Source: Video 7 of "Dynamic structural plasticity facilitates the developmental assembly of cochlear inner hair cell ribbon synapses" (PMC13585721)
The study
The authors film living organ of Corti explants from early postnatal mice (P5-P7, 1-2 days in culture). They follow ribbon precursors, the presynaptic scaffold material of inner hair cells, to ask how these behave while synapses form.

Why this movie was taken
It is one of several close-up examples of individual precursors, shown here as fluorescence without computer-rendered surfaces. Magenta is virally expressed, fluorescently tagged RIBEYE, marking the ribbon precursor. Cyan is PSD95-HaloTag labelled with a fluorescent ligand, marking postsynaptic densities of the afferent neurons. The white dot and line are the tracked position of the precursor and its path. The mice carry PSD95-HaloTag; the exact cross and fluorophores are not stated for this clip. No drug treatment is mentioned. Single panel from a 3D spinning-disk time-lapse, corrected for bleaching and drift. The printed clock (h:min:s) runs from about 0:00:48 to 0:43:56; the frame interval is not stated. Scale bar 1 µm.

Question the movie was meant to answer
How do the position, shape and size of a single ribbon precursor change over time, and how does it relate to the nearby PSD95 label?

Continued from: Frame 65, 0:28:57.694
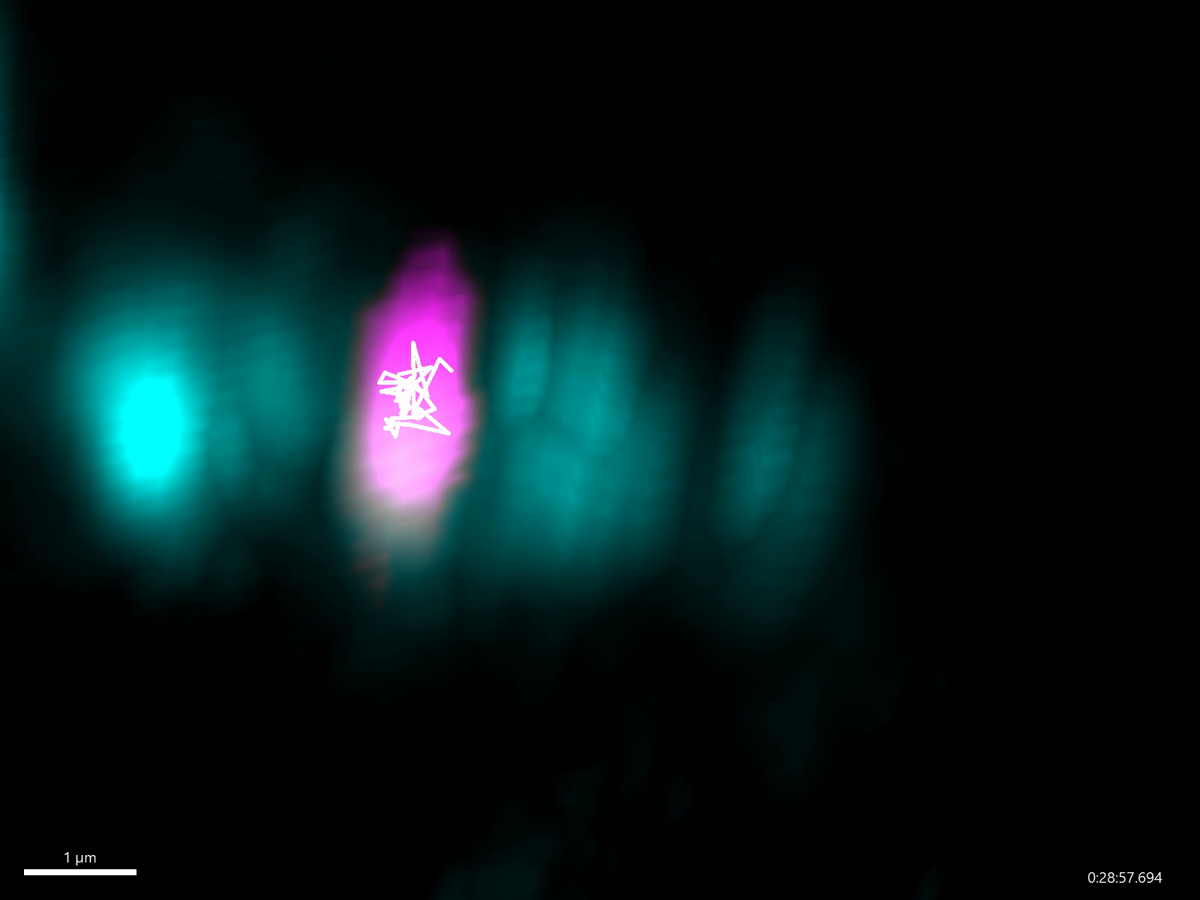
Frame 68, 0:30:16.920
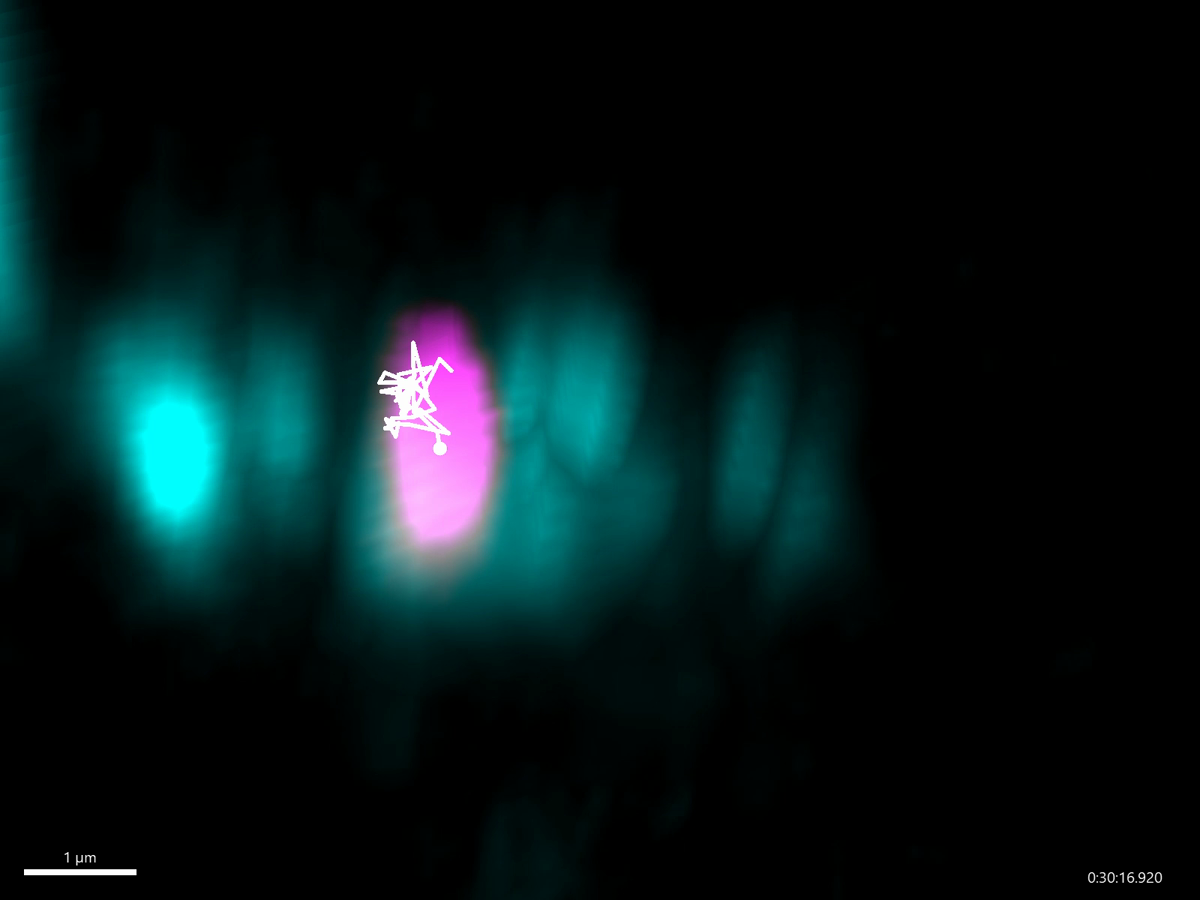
The ribbon precursor stays in contact with the postsynaptic density at its tip, but shifts to the edge of its territory. It first steps about 0.2 µm away from the flanking density and toward the tip, while that density moves only about 0.1 µm. After a repeated field, it shifts another 0.15-0.2 µm toward the tip as that density moves by a similar amount. Their net sideways shifts nearly match, while the farthest contacts move little or the opposite way. This suggests local membrane or terminal deformation, perhaps with delayed coupling, though a brief motor pull could have started the step.

RIBEYE also becomes shorter and rounder, mainly because its end away from the tip contact withdraws. That moves its centre toward the contact, so part of the tracked displacement is probably reshaping, tilt or reduced axial blur, not transport. PSD95 now borders both sides of the tip and merges with signal from the contacts opposite the flanking density, making partner identity less certain. No fragment separates, so shortening does not establish material loss.

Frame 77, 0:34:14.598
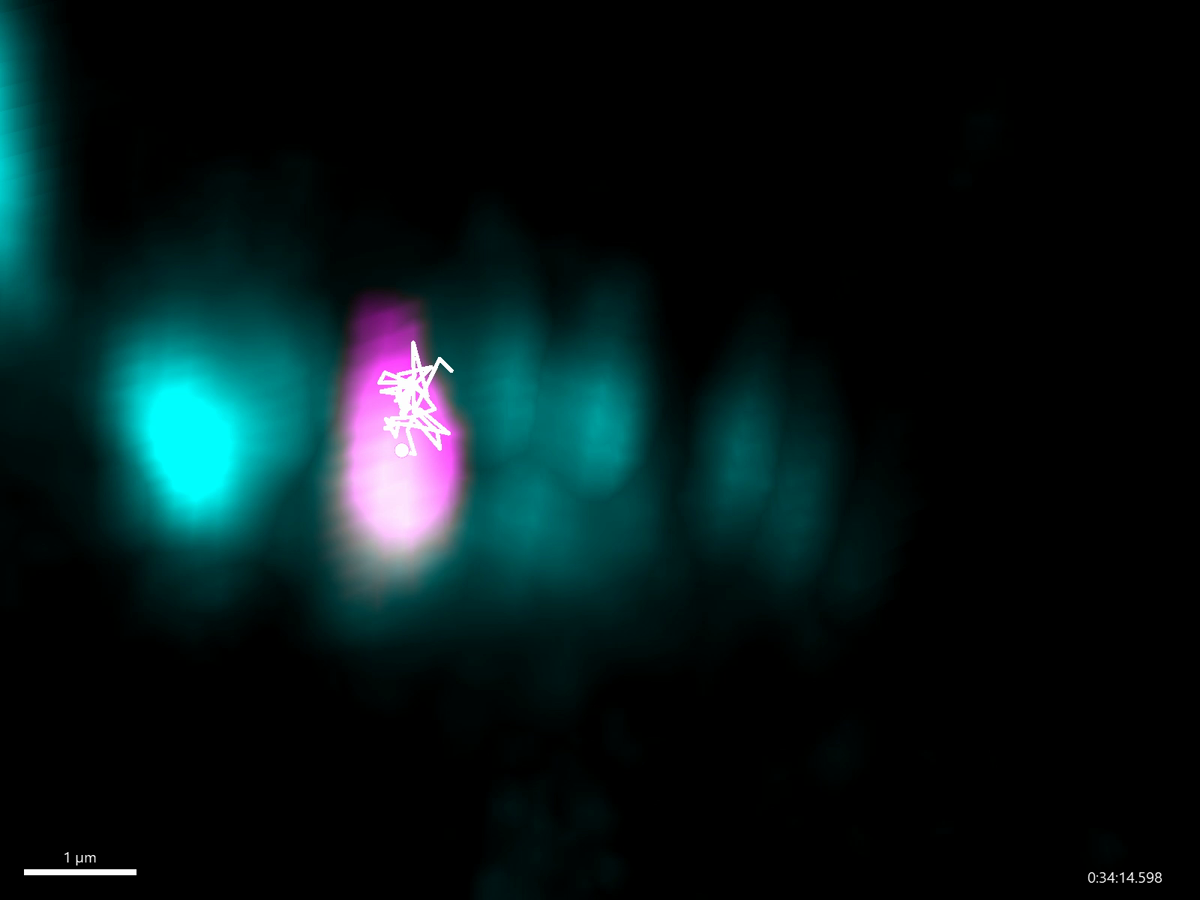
The ribbon precursor recoils from the edge of its territory and settles more squarely over the postsynaptic density at its tip. Most of the sideways return, about 0.3 µm, occurs early. Along its long axis it also pulls back by about 0.25 µm at first, but about three minutes later it steps toward the tip again and ends at its earlier depth, so only the sideways recoil lasts. This back-and-forth fits an elastic tether better than directed transport, although long-axis movement is the part most affected by blur and reshaping. The flanking density meanwhile creeps about 0.2 µm the opposite way, so the two converge and simple shared drift cannot explain the return. Local membrane deformation or rotation still could.

PSD95 overlap first favours the tip edge facing the flanking density, then spreads across the tip and is strongest at the end. PSD95 on the opposite side fades, so that signal is less likely to be feeding the overlap, which strengthens the case for the tip contact as partner. Better alignment in depth could also contribute.

RIBEYE's withdrawn end extends again early on, and its outline is longest shortly before the end, then shortens. The earlier shortening was therefore probably reversible reshaping, tilt or blur, not material loss.

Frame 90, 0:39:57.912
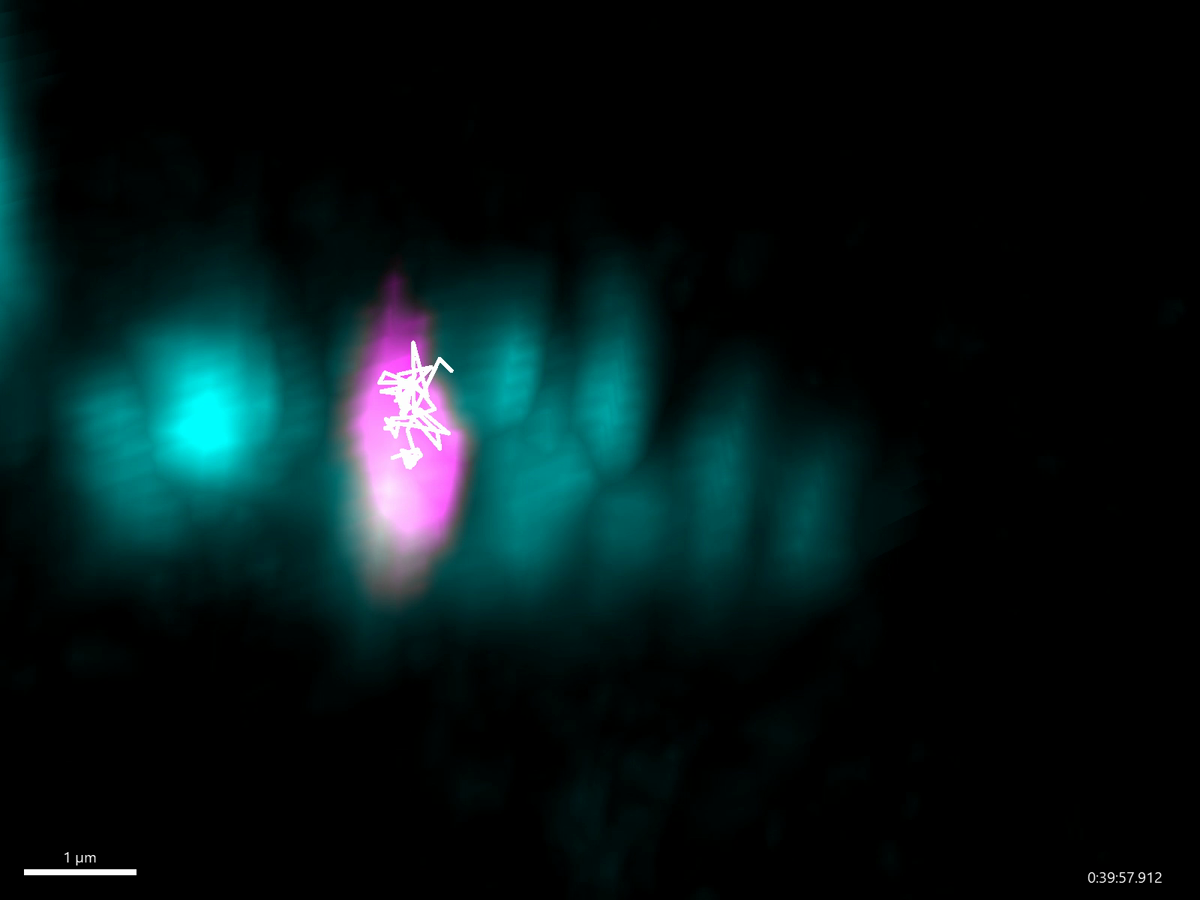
The ribbon precursor settles at the tip-ward edge of its territory instead of recoiling into the older part of its track. Over nearly six minutes its sampled positions stay within about 0.2 µm and end only about 0.1 µm from the previous note. A shorter or stiffer tether near the tip contact could do this, but PSD95 contacts on both sides now also lie about 0.6 µm farther in the tip-ward direction than early in the movie. Much of the tip-ward shift is therefore probably tissue drift carrying the whole territory, and a few quiet minutes do not prove stable anchoring.

PSD95 overlap falls from its earlier peak, then fluctuates, mostly along the tip and the edge facing the flanking density. Because the precursor barely moves meanwhile, turning, terminal movement or focus explains this better than repeated detachment. The flanking signal resolves into a smaller bright core and a dimmer patch on its far side. Some of the brightening I read as possible scaffold gain may therefore have been overlapping contacts, although real redistribution remains possible. The contacts opposite also rearrange.

RIBEYE's end away from the contact thins into a point that disappears and returns, giving no sustained growth, fusion or splitting within this interval.

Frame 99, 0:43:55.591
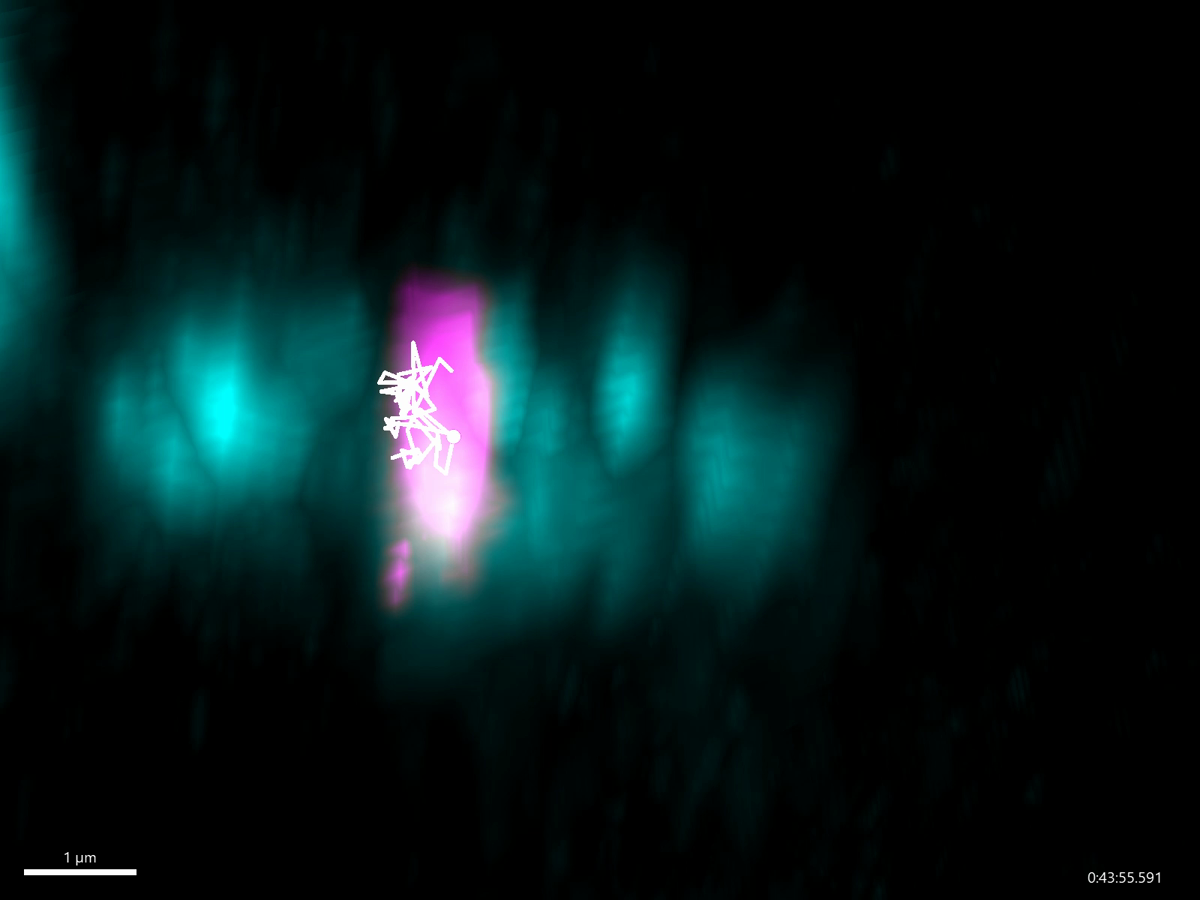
The ribbon precursor leaves its quiet spot but not its territory. It steps about 0.3 µm away from the flanking density and then moves back and forth along the blurred long axis, ending about 0.4 µm from the previous note. Any stiffer tether was therefore at most temporary. The flanking density shifts the same way by only about 0.15 µm, so tissue motion explains part of the move. PSD95 overlap at the tip spreads, fades and returns, with the overlap zone displaced alongside the precursor, which still favours a compliant link to that contact.

RIBEYE's outline becomes unstable in the last minutes. Its end away from the tip first trails off into faint specks. A compact RIBEYE spot then appears beside the tip, joined to the body by a dim bridge, and in the last view RIBEYE there forms a thin sliver against the tip edge. It could be budding off, or be a second precursor arriving, but ragged, noisier signal could also produce it, so neither fission nor fusion is established.

Over 43 minutes the track covers only about 0.7 by 1.2 µm: confined mobility beside PSD95. RIBEYE's projected outline is now roughly 40% larger on average than in the first five minutes, most of it gained in the first 20 minutes. Accumulation is possible, but brightness clipping, bleaching correction and blur leave true growth unproven.

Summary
The inner hair cell builds each ribbon from RIBEYE-rich precursors that must end up opposite a PSD95-containing afferent density. Other work shows that precursors move partly along microtubules and both fuse and split (PMC11042220). Here, one precursor already overlies a PSD95 patch at 0:00:48, with a brighter patch on its flank, and it stays in a small territory for 43 minutes. Its track covers about 0.7 by 1.2 µm, reverses often, and ends about 0.6 µm from its start.

Its motion alternates between quiet spells and short steps. It jumps about 0.35 µm just before 0:27:12, mostly recovers by 0:28:58, reaches an edge by 0:30:17 and recoils sideways by 0:34:15. It is quiet until about 0:39:58, then moves again. A compliant tether probably explains the steps. The slow tip-ward shift of the track, about 0.7 µm, is largely shared by contacts on both sides, so it is probably tissue drift.

PSD95 under the precursor's tip-ward half weakens around 0:09–0:17 and strengthens again, while the bright flanking density separates from it. RIBEYE brightens and its outline enlarges over the first 20 minutes, then plateaus. Small RIBEYE specks appear beside it briefly near 0:26 and again near the end.

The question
The movie answers this partly. Position is clearest: the precursor is mobile but confined, with no sustained directed run (full track at 0:43:56). Mean-squared displacement rises far less than in proportion to time (exponent about 0.3 up to about 8 minutes), though localisation error also lowers this value. Shape fluctuates, from tapered and ragged (0:27:12) to shorter and rounder (0:30:17) to elongated again (0:43:56).

Size shows an apparent gain: at one fixed display level, projected RIBEYE area averages about 1.7 µm² in the first five minutes, 2.35 µm² by about 20 minutes and 2.5 µm² at the end. Apparent length varies between about 2 and 3 µm. Axial blur inflates these values, and clipping and bleaching correction affect them, so true volume growth is unproven.

The precursor keeps overlap with the PSD95 patch under its tip-ward half (0:00:48, 0:30:17, 0:43:56), while the flanking density, if it is the same one throughout, goes from abutting to well separated (0:27:12). In the surface-rendered version of this recording (Supplementary Video 6), RIBEYE overlaps PSD95 in every distinct view, and the authors present it as a continuously synaptic precursor. This supports lasting association with the tip contact but does not prove anchoring, fusion or fission.

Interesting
1. The flanking and farthest PSD95 patches end displaced sideways the same way by roughly 1.2–1.7 µm, while the precursor and its tip contact end much closer to where they began. The hair cell may hold this pair while other terminals shift, or the tissue may deform. Confidence is moderate for the shift, low for the cause, because patches may be misidentified. Label hair-cell and terminal membranes and track all contacts in 3D.

2. The precursor steps, then often recoils partway (0:27:12–0:34:15). An elastic link, perhaps through Bassoon, which anchors ribbons at the active zone (reviewed in PMC10998851), or microtubules, could do this. Confidence is moderate for confinement, low for mechanism. Film faster, with and without Bassoon or nocodazole, after subtracting the drift of neighbouring contacts.

3. RIBEYE enlarges early and sheds or gains small specks (0:26:19, 0:43:03, 0:43:56). The precursor may accumulate and exchange material at the contact, or changing signal level and noise may mimic this. Confidence is moderate for the brightening, low for real growth or exchange. Measure unclipped RIBEYE in 3D against a non-bleaching reference, and photoconvert the main body to see whether specks carry its RIBEYE.

